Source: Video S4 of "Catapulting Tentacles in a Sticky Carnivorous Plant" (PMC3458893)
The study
The authors grow the carnivorous sundew Drosera glanduligera in a greenhouse and study its trap leaves. Each leaf carries two kinds of touch-sensitive tentacles: glue-tentacles, which bear sticky drops, and glue-free snap-tentacles, which extend from the leaf margin and have a head with a raised gland that makes no mucilage. The authors film prey capture and tentacle motion, and examine tentacle anatomy.

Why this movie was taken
It records a single snap-tentacle on an untreated plant, stimulated by hand by touching its head with a fine nylon thread. It was filmed through a dissecting microscope with a cold light source and a high-speed camera, and was used to measure motion of the tentacle head. Single panel, greyscale; no stain or fluorescent marker, plant parts look dark on a bright background. Recorded at 2000 frames per second (0.5 ms per frame if none were dropped), played at 25. No clock or scale bar is visible in the frames supplied. Whether the touch itself falls within the clip is not stated.

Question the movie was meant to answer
What, if anything, does a snap-tentacle do after its head is touched, which part of it changes shape, and over what time course?

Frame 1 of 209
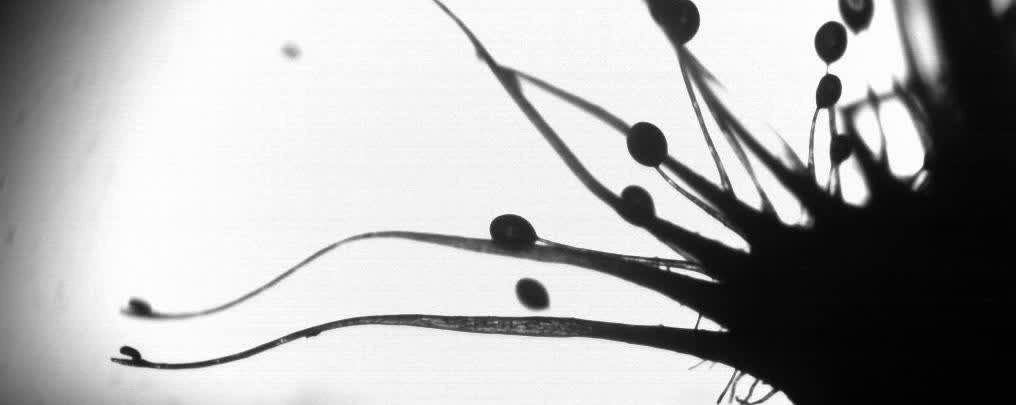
A trap leaf of *Drosera glanduligera* is seen here edge-on, with its marginal snap-tentacles set outward like levers around a sticky centre. The opaque mass is the leaf blade. Shorter glue-tentacles rise from it, carrying mucilage drops that hold prey. Two long snap-tentacles reach well beyond them, each with a broad stalk tapering to a thin outer part and a drop-free head bearing a raised gland on its upper side, where a walking insect would probably brush it.

In other sundews, bending the head produces a receptor potential, which triggers action potentials that run down the stalk to a bending zone. Movement there requires the two faces of the stalk to change length unequally, through water shifts, wall extension or release of stored elastic stress. The touch experiment asks whether this tentacle responds, where it bends and how fast, and the speed will limit which mechanisms are plausible.

Both snap-tentacles are now extended, with no sharp bend at any point, which fits an unfired, set state. Their gentle S-curve is probably resting form. Lengthwise texture in the nearer stalk suggests files of elongated cells. No thread is visible, so the head may not yet have been touched, or the signal may already be travelling.

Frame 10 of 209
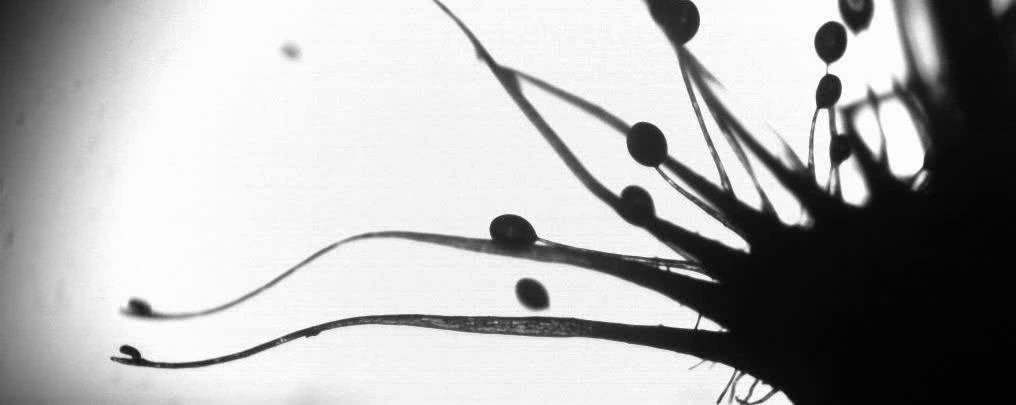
The nearer snap-tentacle is already bending, but so slightly that its set posture hides it. Over these 4.5 ms (nine frames at 2000 per second) its head creeps toward the gland-bearing side by about a sixth of the thickness of the thin outer stalk, roughly 0.15° of turn, and more in the second half than in the first. The neighbouring snap-tentacle and the stalk base do not move at all, so this is the tentacle's own first response and not drift of the leaf. The broad stalk shows no visible new curve at so small an angle.

The touch and its electrical messages therefore probably came before the first frame, and the silent latent period is already over. No thread lies against the head, and a push would make so slender a stalk quiver, not glide. In the Cape sundew a touch sets off a receptor potential and a series of action potentials that run from head to stalk base, and several are needed before a tentacle inflects (PMC10181276). None of that shows here; what shows is the first faint output of the motor tissue.

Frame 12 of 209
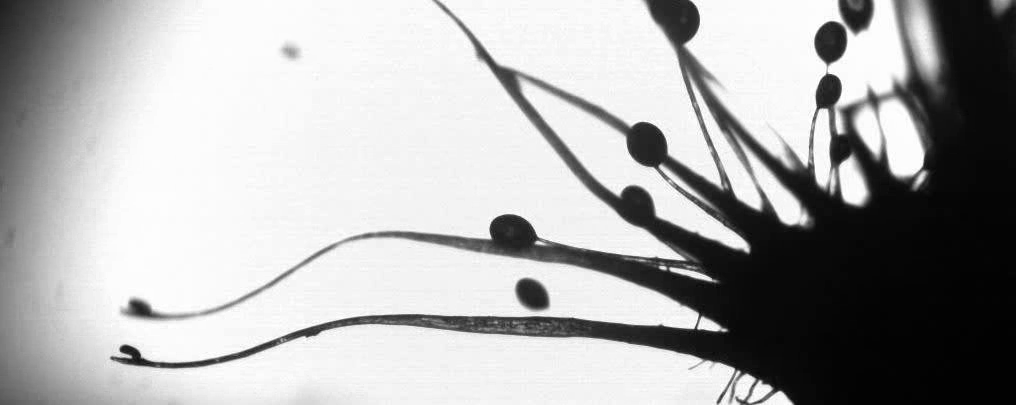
The motor tissue is adding bend a little faster: in this 1 ms the head creeps up at about one and a half times its average pace over the preceding 4.5 ms. Its total rise since the first frame is still only about a quarter of the thickness of the thin outer stalk, or 0.2° of turn, so no curve can yet be seen in the broad stalk. The neighbouring snap-tentacle and the stalk base stay exactly where they were.

A creep that grows from such a small beginning is not how a freely released spring working against strong drag would start, since that would move fastest at once. It fits a drive that is itself still building, as turgor or wall stress changes in a growing number of motor cells. One millisecond is too short to tell which, because ion movements and water flow leave no trace in a silhouette.

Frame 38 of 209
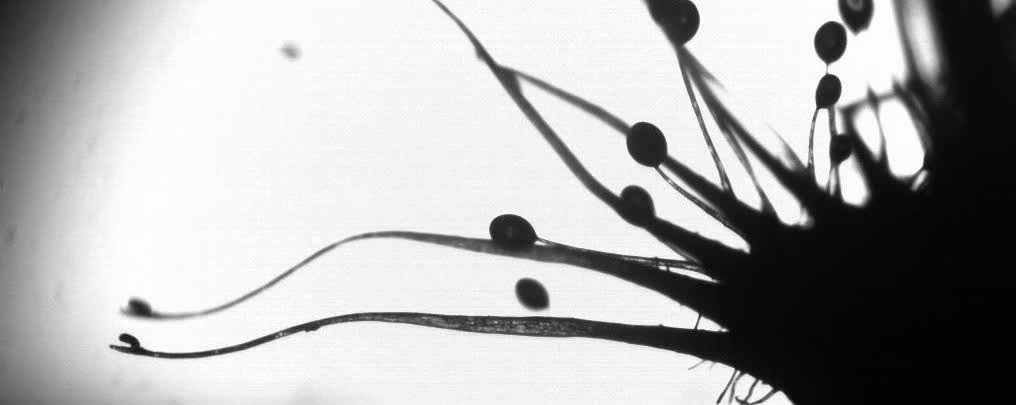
The bend of the nearer snap-tentacle has grown from a hidden creep to a visible lift of the head toward the side that carries the raised gland, the direction that would swing prey toward the glue-tentacles. Over these 13 ms the head rises by about twice the thickness of the thin outer stalk, nearly 2° of turn, and its speed doubles roughly every 4 ms. The neighbouring snap-tentacle stays put, so one tentacle is responding, not the leaf.

The thin outer part keeps its S-curve and is carried along like a passive lever, while the stalk base stays fixed. Tracing the turn back puts the pivot in the broad, textured stretch of the stalk between them. There the lower face must be lengthening relative to the upper, by swelling of lower cells, turgor loss in upper cells, or both.

The near-exponential build-up suggests a drive that feeds on itself or is still being recruited: turgor changes spreading through more cells, or a wall that yields more easily as it bends. It does not by itself separate water movement from stored elastic stress.

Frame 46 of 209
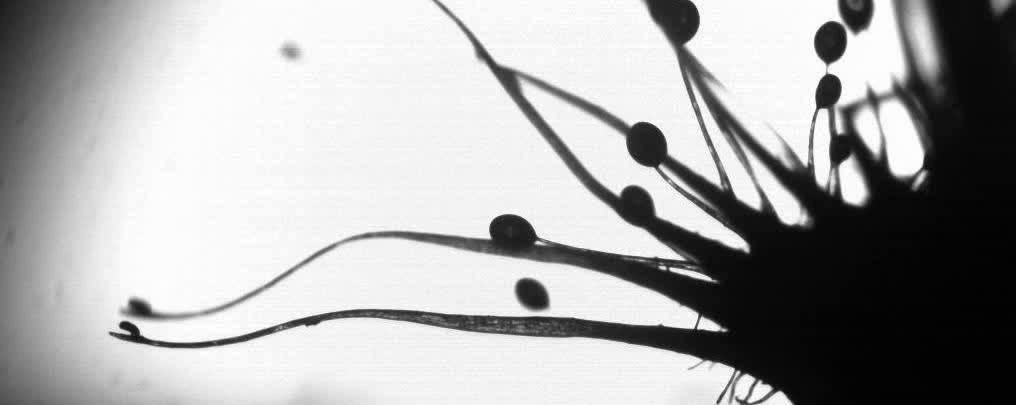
The triggered snap-tentacle keeps lifting its head toward the gland-bearing side in one smooth, uninterrupted sweep that is clearly accelerating: each half-millisecond step at the end of these 4 ms is about twice the step at the start. There is no pause or rebound, and the neighbour stays still, so the response remains confined to one tentacle.

The bend can now be placed a little better. The head moves most, the shoulder of the outer curve much less, and the proximal stalk hardly at all, while the S-curved outer part keeps its shape. The tentacle is thus pivoting about the broad, textured middle of the stalk, where a small curvature is magnified by the long lever into a quick head movement.

The added angle is only about 2°, so the motor tissue needs little unequal length change so far. Short-range water movement between neighbouring cells could still contribute. The speed is still doubling about every 4 ms, as in the earlier build-up, which points to one growing process, not a sudden latch release or buckling jump.

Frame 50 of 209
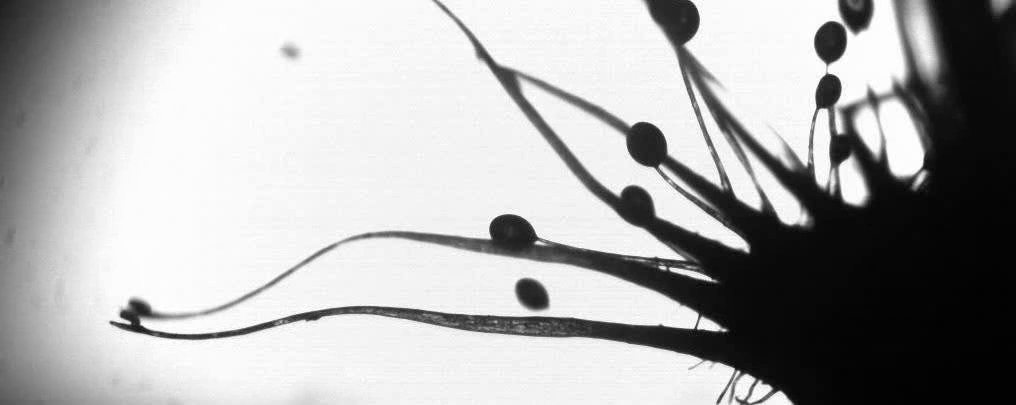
The triggered snap-tentacle is still gathering pace: its outer part turns about one and a half degrees in these 2 ms, and each half-millisecond step of the head is larger than the one before. The motor tissue has therefore not begun to run down. The head and its raised gland keep their shape and ride on the stiff outer part, while the shoulder of the curve rises less and the stalk base stays fixed. This again puts the active bending in the broad stalk.

The rising gland now overlaps the neighbour's head in silhouette, but the neighbour is out of focus, at another depth, and does not budge. The two are therefore probably not touching, and the neighbour is not being pushed.

Sustained motion on this scale is far too fast for growth by irreversible wall extension. Rapid water shifts over cell-sized distances, release of stored elastic stress, or both remain plausible.

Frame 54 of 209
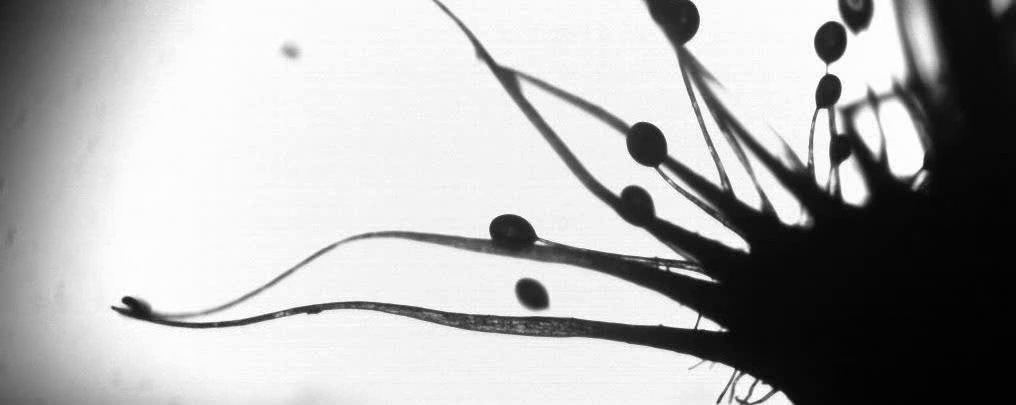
The triggered snap-tentacle is still speeding up: its outer part swings through about two to two and a half degrees in these 2 ms, and the head travels roughly a third farther than in the previous 2 ms. The motor tissue is therefore still adding curvature faster than tissue stiffness and air drag can slow it.

The head rises much farther than the shoulder of the outer curve, while the base stays fixed. Tracing this turn back puts the effective pivot within the broad, textured stretch of the stalk, strengthening the case for a hinge there. The S-curved outer part keeps its form and does not visibly lag, so it still acts as a stiff lever.

The raised gland now sweeps across the neighbour's head without displacing it, supporting separation in depth. The continuing acceleration could come from growing turgor differences or released elastic stress; without an abrupt kink, it does not distinguish them.

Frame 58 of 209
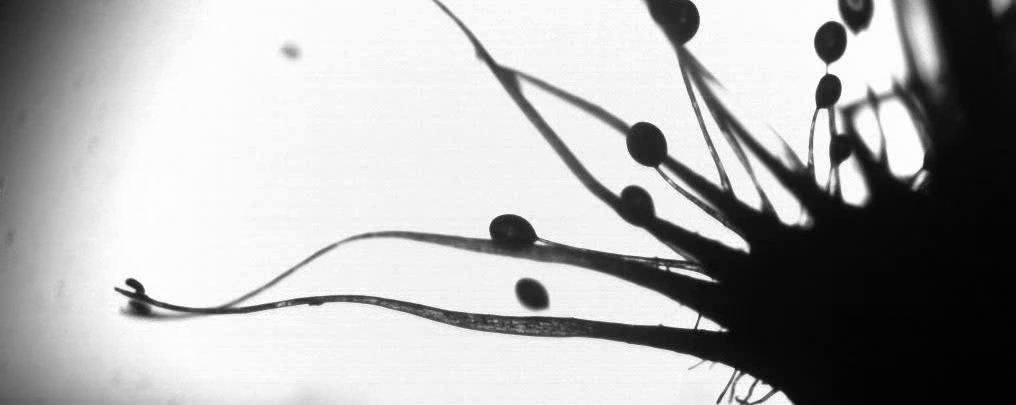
The triggered snap-tentacle is still gaining speed: its head travels about a third farther in these 2 ms than in the previous 2 ms, and the outer part turns another two to three degrees. The motor tissue is therefore still building its drive, without slowing or a sudden snap-through.

The head rises about twice as far as the shoulder of the outer curve, which places the pivot toward the outer end of the broad, textured stalk, where slight upward concavity is beginning to show. If this turn is spread along that stretch, the lower face needs to gain only about one percent in length over the upper. Such a small strain could come from modest swelling below, shrinkage above or elastic recoil, so the mechanism remains open.

The raised gland has now cleared the neighbour's head, which reappears undisturbed in its old position. This supports the earlier reading that the two lie at different depths and that only one tentacle has fired.

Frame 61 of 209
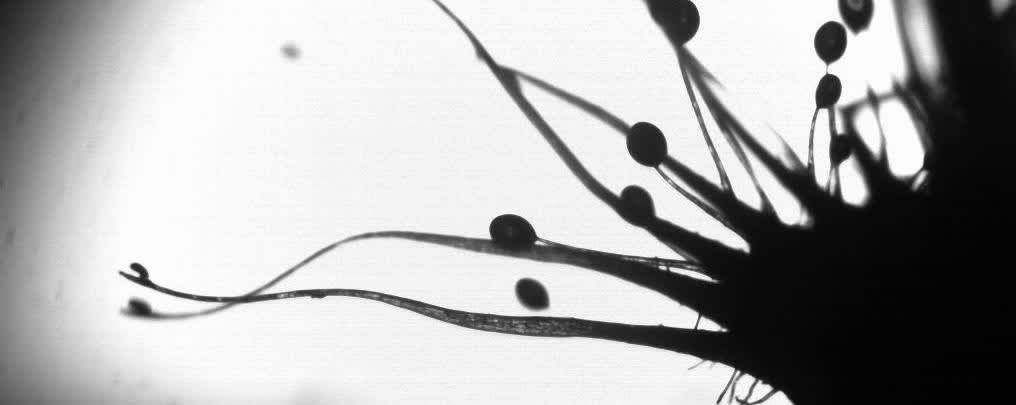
The triggered snap-tentacle keeps bending harder, turning its outer part through about another two and a half degrees in 1.5 ms. That is about 1.7° per millisecond, roughly a fifth faster than in the previous interval, and the three half-millisecond steps grow slightly. The motor tissue shows no sign of running down.

The head travels about twice as far as the shoulder of the outer curve and has begun to draw slightly inward as it rises. This is the arc expected of a rigid lever turning about the broad, textured stalk. The thin outer part and raised gland keep their shapes, so they are probably passive.

The gain in speed is becoming proportionally smaller than in the first milliseconds, when the pace doubled about every 4 ms. Resistance, perhaps from water moving through the tissue or from wall stiffness, may be starting to tell, but the drive still exceeds it. There is no runaway jump of the kind buckling can produce. The neighbouring snap-tentacle remains unfired.

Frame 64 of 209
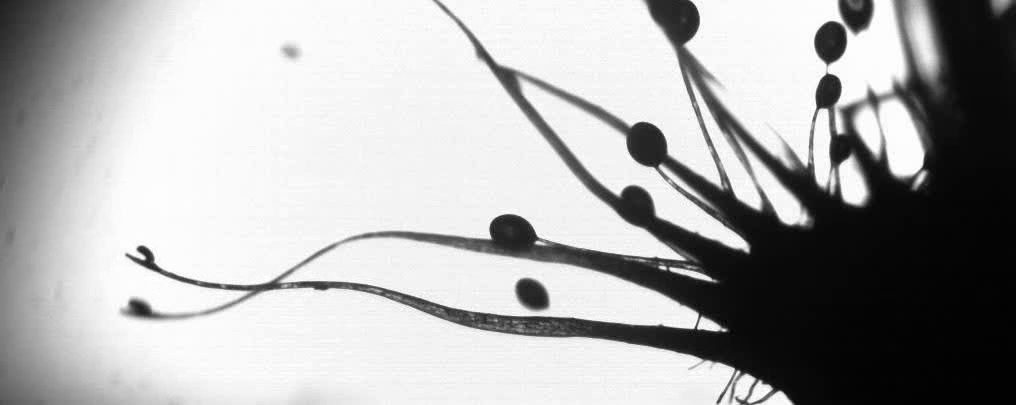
The triggered snap-tentacle is still accelerating: its outer part turns through nearly another three degrees in 1.5 ms, close to two degrees per millisecond, with the head moving about a seventh faster than in the previous interval. There is neither a snap-through jump nor braking.

The head again rises about twice as far as the shoulder, which places the pivot in the broad stalk. The upward concavity near its outer end is a little clearer and has no kink, so a stretch of tissue is probably curving rather than one sharp joint folding. The outer part and raised gland still ride along unchanged.

The unequal strains are adding up and probably now total a few percent. Speed alone does not rule out water: single maize leaf cells exchange water with half-times of about a second at best (PMC6210020), but for this species' tentacle the limit set by water moving through the tissue has been estimated at only about 16 ms (PMC8150269). Prestressed walls may still be helping. The neighbour stays unfired.

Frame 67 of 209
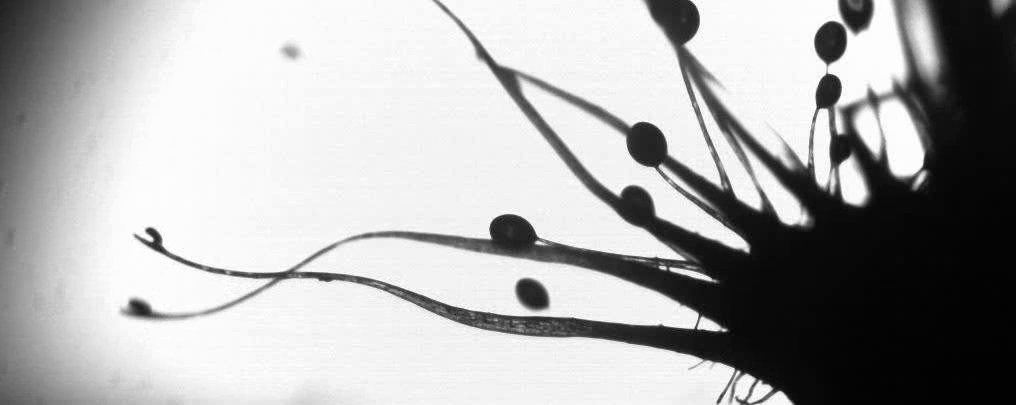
The triggered snap-tentacle is still in full powered swing: its outer part turns about another three degrees in 1.5 ms, and the head moves about a tenth faster than in the previous interval. The motor tissue has kept raising its pace, by a smaller fraction each time, so the driving stress is not yet running down.

The head again rises about twice as far as the shoulder, while the basal stalk stays fixed, so the bending remains in the broad stalk. Its upper outline there is more concave but still smooth. The head also moves inward by a bit under half its rise. Much of that comes from the steepening arc, though shortening of the stalk's upper face could add to it, as could a slight turn out of the viewing plane. Shrinkage above, swelling below and elastic recoil thus remain unseparated, and no buckled fold is visible in silhouette. The neighbour stays set.

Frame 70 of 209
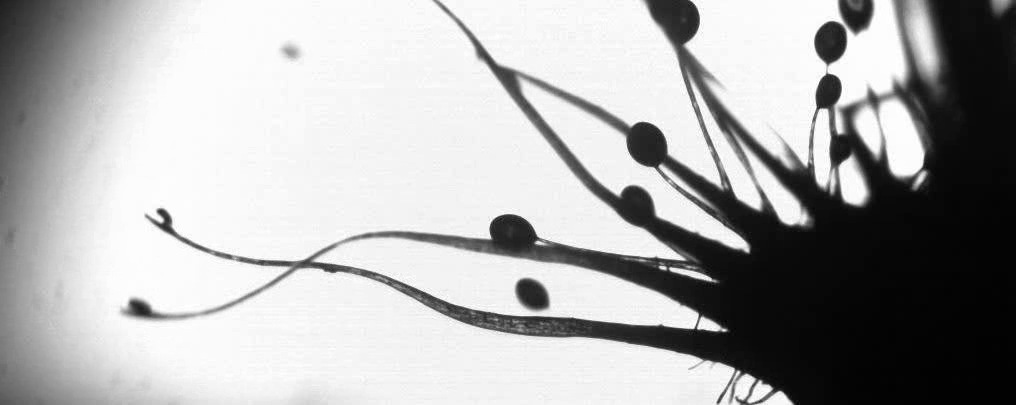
The triggered snap-tentacle is still quickening a little: its outer part turns through more than another three degrees in 1.5 ms, with the head moving nearly a tenth faster than before. The motor tissue is now adding curvature at more than two degrees per millisecond, with no sign of braking as the bend deepens. Spread along the curving stretch of the broad stalk, this needs the two faces to diverge in length by roughly half a percent per millisecond. Small, simultaneous water shifts in many cells over short distances could supply that, and so could elastic stress; the rate alone does not favour either.

The head still rises about twice as far as the shoulder, and the base stays fixed. Its inward travel is now a little over half its rise, more than simple rotation about the mid-stalk readily explains. Some shortening of the upper face or a slight turn out of plane is therefore possible. No fold is visible, and the neighbouring tentacle remains set.

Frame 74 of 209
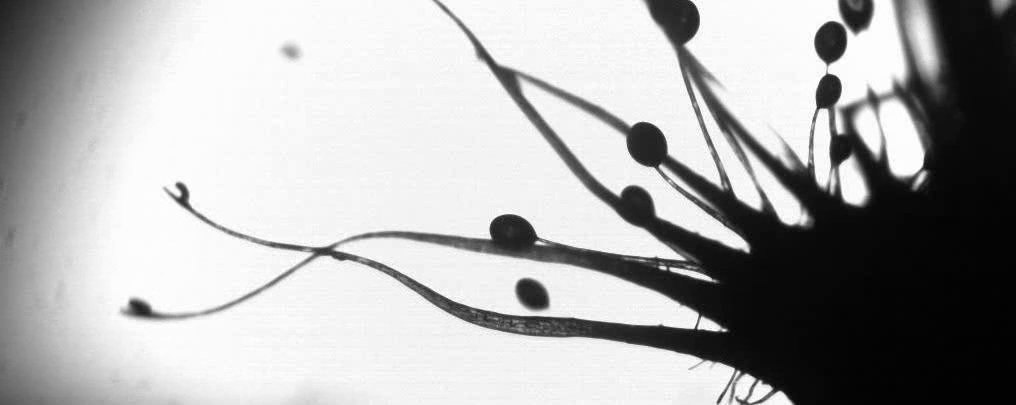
The triggered snap-tentacle is still accelerating slightly: its head turns through about four to five degrees in 2 ms, in nearly even half-millisecond steps, compared with the earlier two degrees per millisecond. The motor tissue is therefore deepening the bend against growing curvature without losing drive. The head still moves almost twice as far as the shoulder and the base stays fixed, so the broad stalk remains the hinge, its upper side smoothly concave and without a visible fold.

The head's inward travel is now roughly two-thirds of its rise. I suggested that upper-face shortening might explain such excess, but in so slender a stalk this turn would shorten the midline only slightly. A slight swing out of plane is more likely, and the outer part looks marginally foreshortened, though a small change in its curve is possible.

Smooth, sustained drive still fits elastic recoil, rapid water shifts or both. The neighbour remains set.

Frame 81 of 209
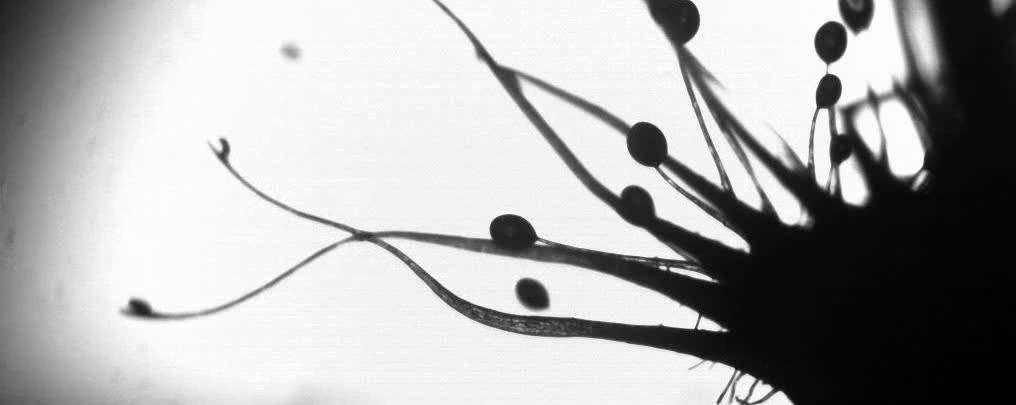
The triggered snap-tentacle drives its bend faster, turning the outer part through about ten degrees in 3.5 ms, near three degrees per millisecond against just over two before. The half-millisecond steps stay nearly even, with no burst or braking, so resistance is not yet overtaking the drive.

The concavity is now distinct where the broad, textured stalk begins to narrow, while the base stays fixed and the thin outer part turns almost as a unit. The hinge is therefore a short zone whose lower face has probably gained several percent, perhaps nearer ten, over the upper since the swing began. A difference that large could require the upper cells to shorten or their walls to wrinkle as well as swelling below, but a silhouette cannot resolve either.

The head now travels inward about as far as it rises, carrying its gland back toward the glue-tentacles. That is more than an in-plane hinge readily gives, so some out-of-plane swing remains likely. The neighbour has not fired.

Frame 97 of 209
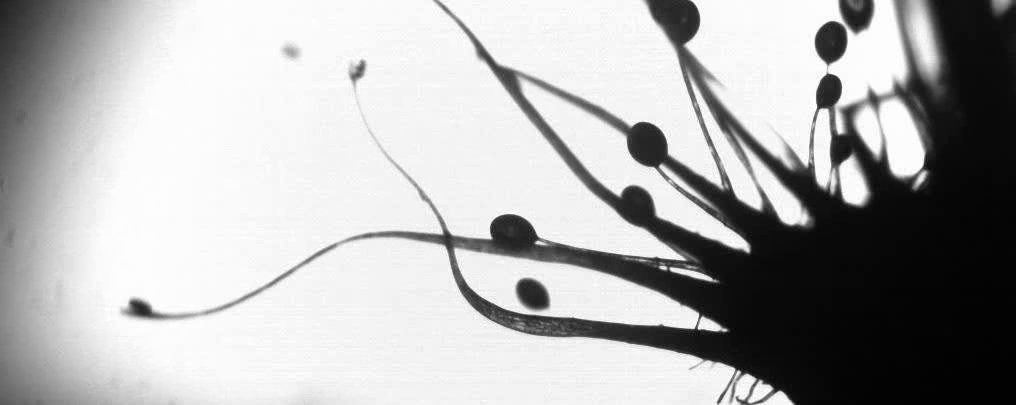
The motor tissue is still delivering a fast, sustained bend, turning the outer part through roughly another 30° in 8 ms, near 4° per millisecond by the end. The head's speed rises only slightly and never bursts or brakes. The tissue is therefore still working after a large deformation, with no sign of passive coasting.

The hinge is now clear: just beyond the broad, textured stalk, where it begins to narrow, the tentacle curves from nearly level to nearly upright, while the base stays fixed. This turn probably adds around a tenth to the length difference between the two faces. So large a strain makes swelling below alone less likely; upper cells have probably shortened, and their walls may be wrinkling, though the outline stays smooth.

The outer part is also swinging out of the viewing plane. The stretch between the head and a small bump on the stalk now looks about a fifth shorter than at the start, while the thin stalk fades out of focus. A lever that keeps its shape would have to lean some 40° away from the plane to look so short, so the angles here are projections. The head's changed silhouette fits some twisting as well. The neighbour remains set.

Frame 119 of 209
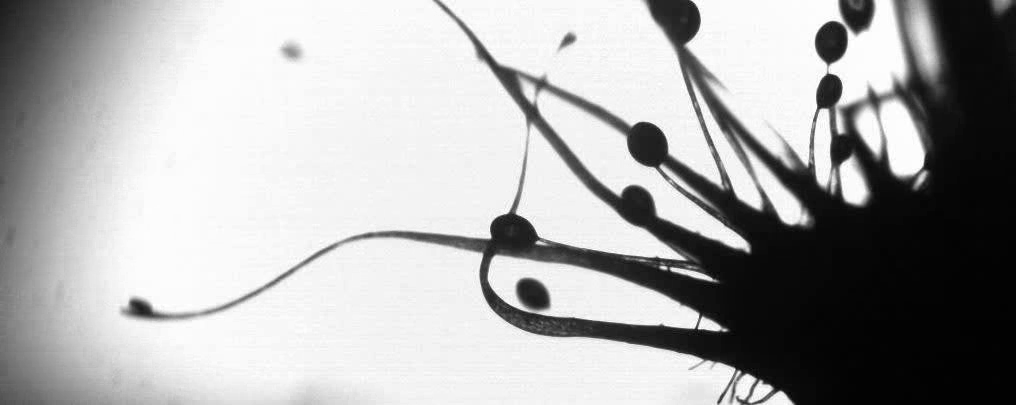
The motor tissue has carried the lever past upright, so the head now points inward over the glue-tentacles, 59 ms into a recording in which it was already creeping at the start. The outer part turned through another 45° or so in 11 ms, about 4° per millisecond. The acceleration has ended: head speed peaked in this interval and is slightly lower in the last few milliseconds, so driving stress and resistance are roughly balanced.

Nearly all the new curvature lies in the same narrowing zone, now a tight C, while the stalk base stays fixed. Its two faces probably now differ in length by a quarter or so. Swelling below alone would hardly supply that, so upper cells have probably shortened or wrinkled, though the inner outline shows no fold.

The forked-looking head now appears as a single drop, consistent with some twisting. The tentacle crosses a mucilage drop without displacing it, so they probably lie at different depths. The neighbour has not fired.

